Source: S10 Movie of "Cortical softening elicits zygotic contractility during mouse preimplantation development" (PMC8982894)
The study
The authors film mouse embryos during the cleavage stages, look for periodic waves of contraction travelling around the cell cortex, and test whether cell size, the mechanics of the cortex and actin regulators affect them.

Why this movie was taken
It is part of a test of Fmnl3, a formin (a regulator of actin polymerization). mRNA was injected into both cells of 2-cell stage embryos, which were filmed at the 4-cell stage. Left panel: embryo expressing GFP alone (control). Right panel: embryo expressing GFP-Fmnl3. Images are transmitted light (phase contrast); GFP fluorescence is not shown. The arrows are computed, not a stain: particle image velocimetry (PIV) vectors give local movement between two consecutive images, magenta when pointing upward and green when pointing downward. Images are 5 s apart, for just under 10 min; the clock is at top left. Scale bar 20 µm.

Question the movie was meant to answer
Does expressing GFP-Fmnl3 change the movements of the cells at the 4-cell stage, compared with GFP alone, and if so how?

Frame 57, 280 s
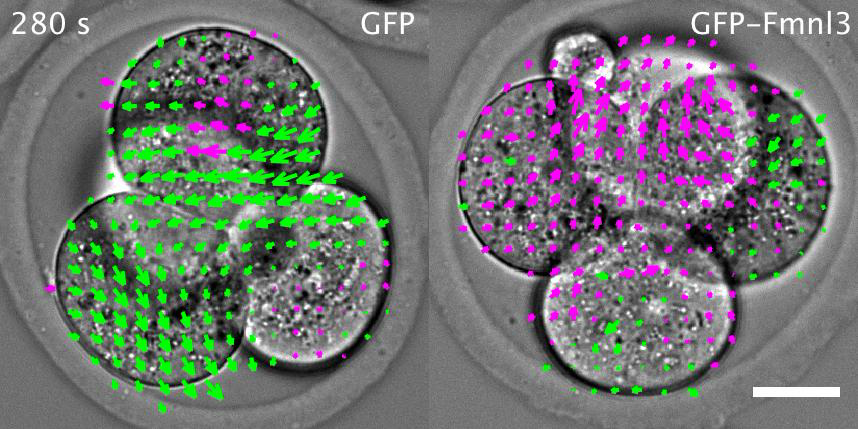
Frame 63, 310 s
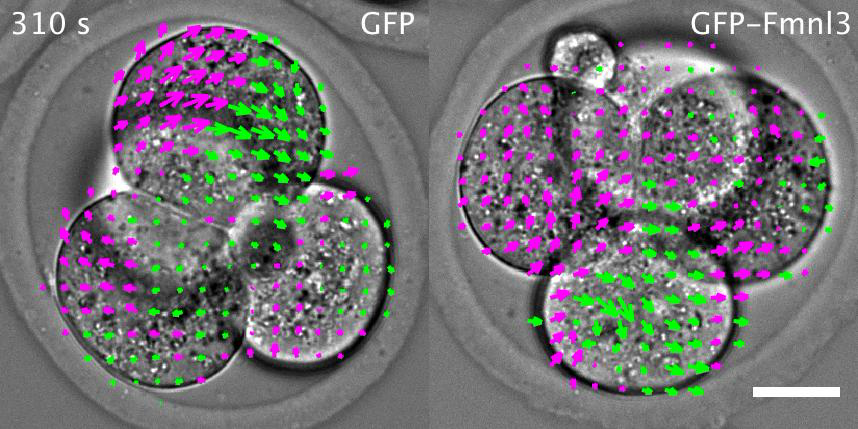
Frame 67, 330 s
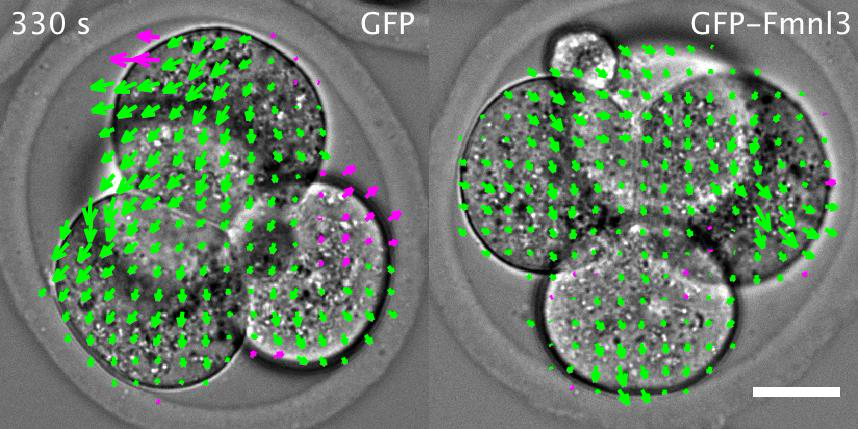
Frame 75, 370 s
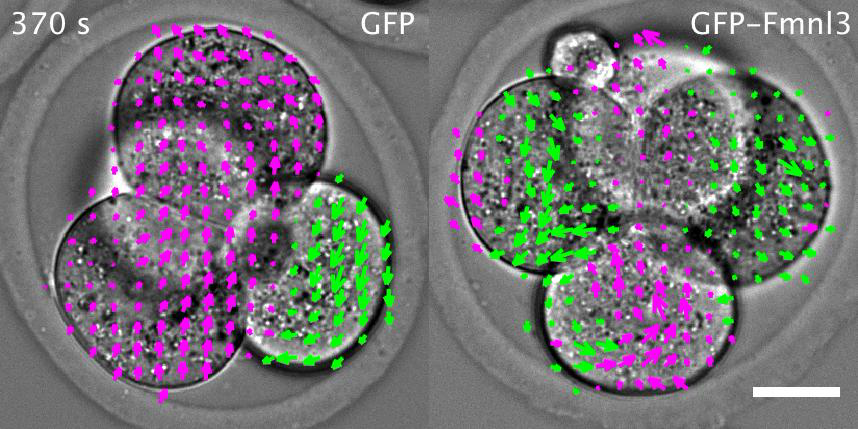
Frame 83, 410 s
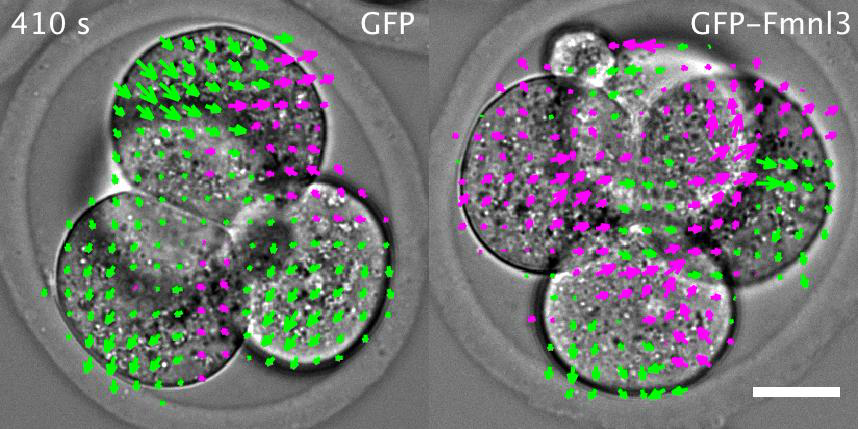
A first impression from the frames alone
The flow switches from to-and-fro swinging to sustained turning in one direction. Seen: before about 270 s the upper cell's contents swing back and forth with no net turn. Later the direction repeatedly runs outward, toward the far flank, inward, toward the right-hand cell, then outward again. Examples are 370-410 s and 510-585 s, with slips near 330 and 450-480 s. Inference: a contraction that first alternates between sites may settle into a wave circulating the actomyosin cortex, with a direction set by contacts or cortical asymmetry. Other work describes travelling cortical waves in these embryos, but the background does not mention a mid-recording switch to one handedness. This is one cell and about three turns, so chance is a serious alternative.

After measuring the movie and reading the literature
Cell's brief circling does not become steady turning
One cell in a control mouse embryo makes about one turn's worth of circular sway for two minutes, but the pictures do not show it continuing, and the printed arrows, which do keep gaining turns, gain no more than random wobbling in two directions could give.

The decisive tests come out against the claim, and one measurement leans towards it. After 270 s the printed arrows in the upper control cell gain +2.16 counter-clockwise turns, as the reader saw, but chance does this with p = 0.137. The cell image itself goes the other way in 5 of 6 regions, also within chance.

Mouse blastomeres at the 4-cell stage rock as contractions pass over their cortex. The reader saw to-and-fro swinging until about 270 s, then steady turning, and proposed a settled circulating wave. I measured the image with arrows masked and the zona subtracted, and decoded the arrows separately.

One part stands. At about 270-400 s the mean movement makes one counter-clockwise turn in 6 of 6 image regions and in the arrows, with p 0.06-0.21.

The rest does not. Before 270 s the arrows already gain +1.08 turns. After 400 s the sign depends on where one averages: the left flank and arrows differ from the other regions. That is expected when movement is nearly along a line, because each reversal can be counted as half a turn either way. A speed-weighted measure avoids this, and shows no late rotation (p 0.48-0.98) and no early-to-late change (p 0.46-0.96) in 0 of 6 regions or the arrows. It would find rotation making up 70% of the motion in 94% of trials, but 30% in only 19%. A rim kymograph shows no preferred travel direction (-0.08, limit 0.21), with a positive control of similar power and a quarter of its samples missing.

No switch was found in 9 of 9 blastomeres from S3, S9 and S8. In S1, 0 of 10 cells has net rotation, while single-turn bouts of either sense occur at chance level.

Arrows refresh every second frame and lead the picture by 5-10 s in this movie, unlike S3 and S9. This affects how stills read but cannot by itself create rotation; the cause of the arrow-image difference is unresolved.

Inferred, not tested: two oscillating components of ordinary contraction drift in and out of quadrature. A passing travelling wave at 270-400 s remains possible; the source's Fig 3B shows such a bout in an isolated 16-cell-stage blastomere. Its spectra discard direction, and the passages and figures read do not discuss handedness. The authors say the vectors show cells displaced by surface contraction rather than streaming, so 'flow' misleads. These conclusions concern one cell.

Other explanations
1) Lasting switch to a circulating wave with fixed handedness: about 4%. For: the arrow turn count (+2.16, p = 0.137). Against: image turns are opposite in 5 of 6 regions; rim kymograph index for 270-585 s is -0.08 against a 95% limit of 0.21. A positive control detects a travelling wave in 94% of trials at 70% of rim motion, 59% at 50%, 22% at 30%; 25% of rim samples were missing.
2) Real but passing travelling wave for one or two periods (270-400 s): about 11%. For: same turn in 6 of 6 regions and the arrows; source Fig 3B shows a bout of parallel oblique waves in an isolated 16-cell-stage blastomere. Against: p 0.06-0.21; rim index 0.04, p = 0.80 (no positive control for so short a window).
3) Display: contributes to the impression. Arrows refresh every second frame and lead the image by about 5-10 s in 3 of 3 S10 cells tested, but not in 7 of 7 cells in S3 and S9. A constant offset cannot by itself create rotation. Why arrows and image differ in late turn count is unresolved: different weighting and sampling are likely, not tested.
4) Stage or embryo drift: zona 0.05 against 0.2 px and subtracted; unlikely, though rigid rocking of the cell was not separated from cortical deformation in the cell averages.

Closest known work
PMC8982894 (source, opened): nearest. Same waves, stage and movie; Fig 3B already shows a bout of waves travelling one way in an isolated cell. Different: no handedness or switch analysed. Left as new: nothing established.
PMC8484676 (opened, passages): model of Rho/actin waves compared with starfish oocytes, where oscillating or static patterns give way to domains of one-way waves. Similar idea of direction selection; different cell, signal and method.
PMC8096435 (opened; no passage matched PeCoWaCo, direction or rotation): Myh9/Myh10 mutant mouse embryos.
PMC6803361 (abstract only): rotational cortical flow in compressed C. elegans embryos at cytokinesis.
PMC9206115 (abstract only): Rho/actin excitability waves in frog and starfish.

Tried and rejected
Unwrapped turn count as main statistic: whole-film values run from -1.34 to +1.95 turns across six image regions and +2.22 in arrows, because near-180-degree reversals are ambiguous; speed-weighted rotation used instead. Clockwise turn count after 400 s (p = 0.001 in 2 of 6 regions) rejected as region-dependent and post hoc. Single-draw positive control was erratic (p 0.006, 0.29, 0.04) and was replaced by 300-draw power. GFP-Fmnl3 F_right has a 130-s bout with p = 0.02: one of 18 regions (17 cells) tested, not pursued.

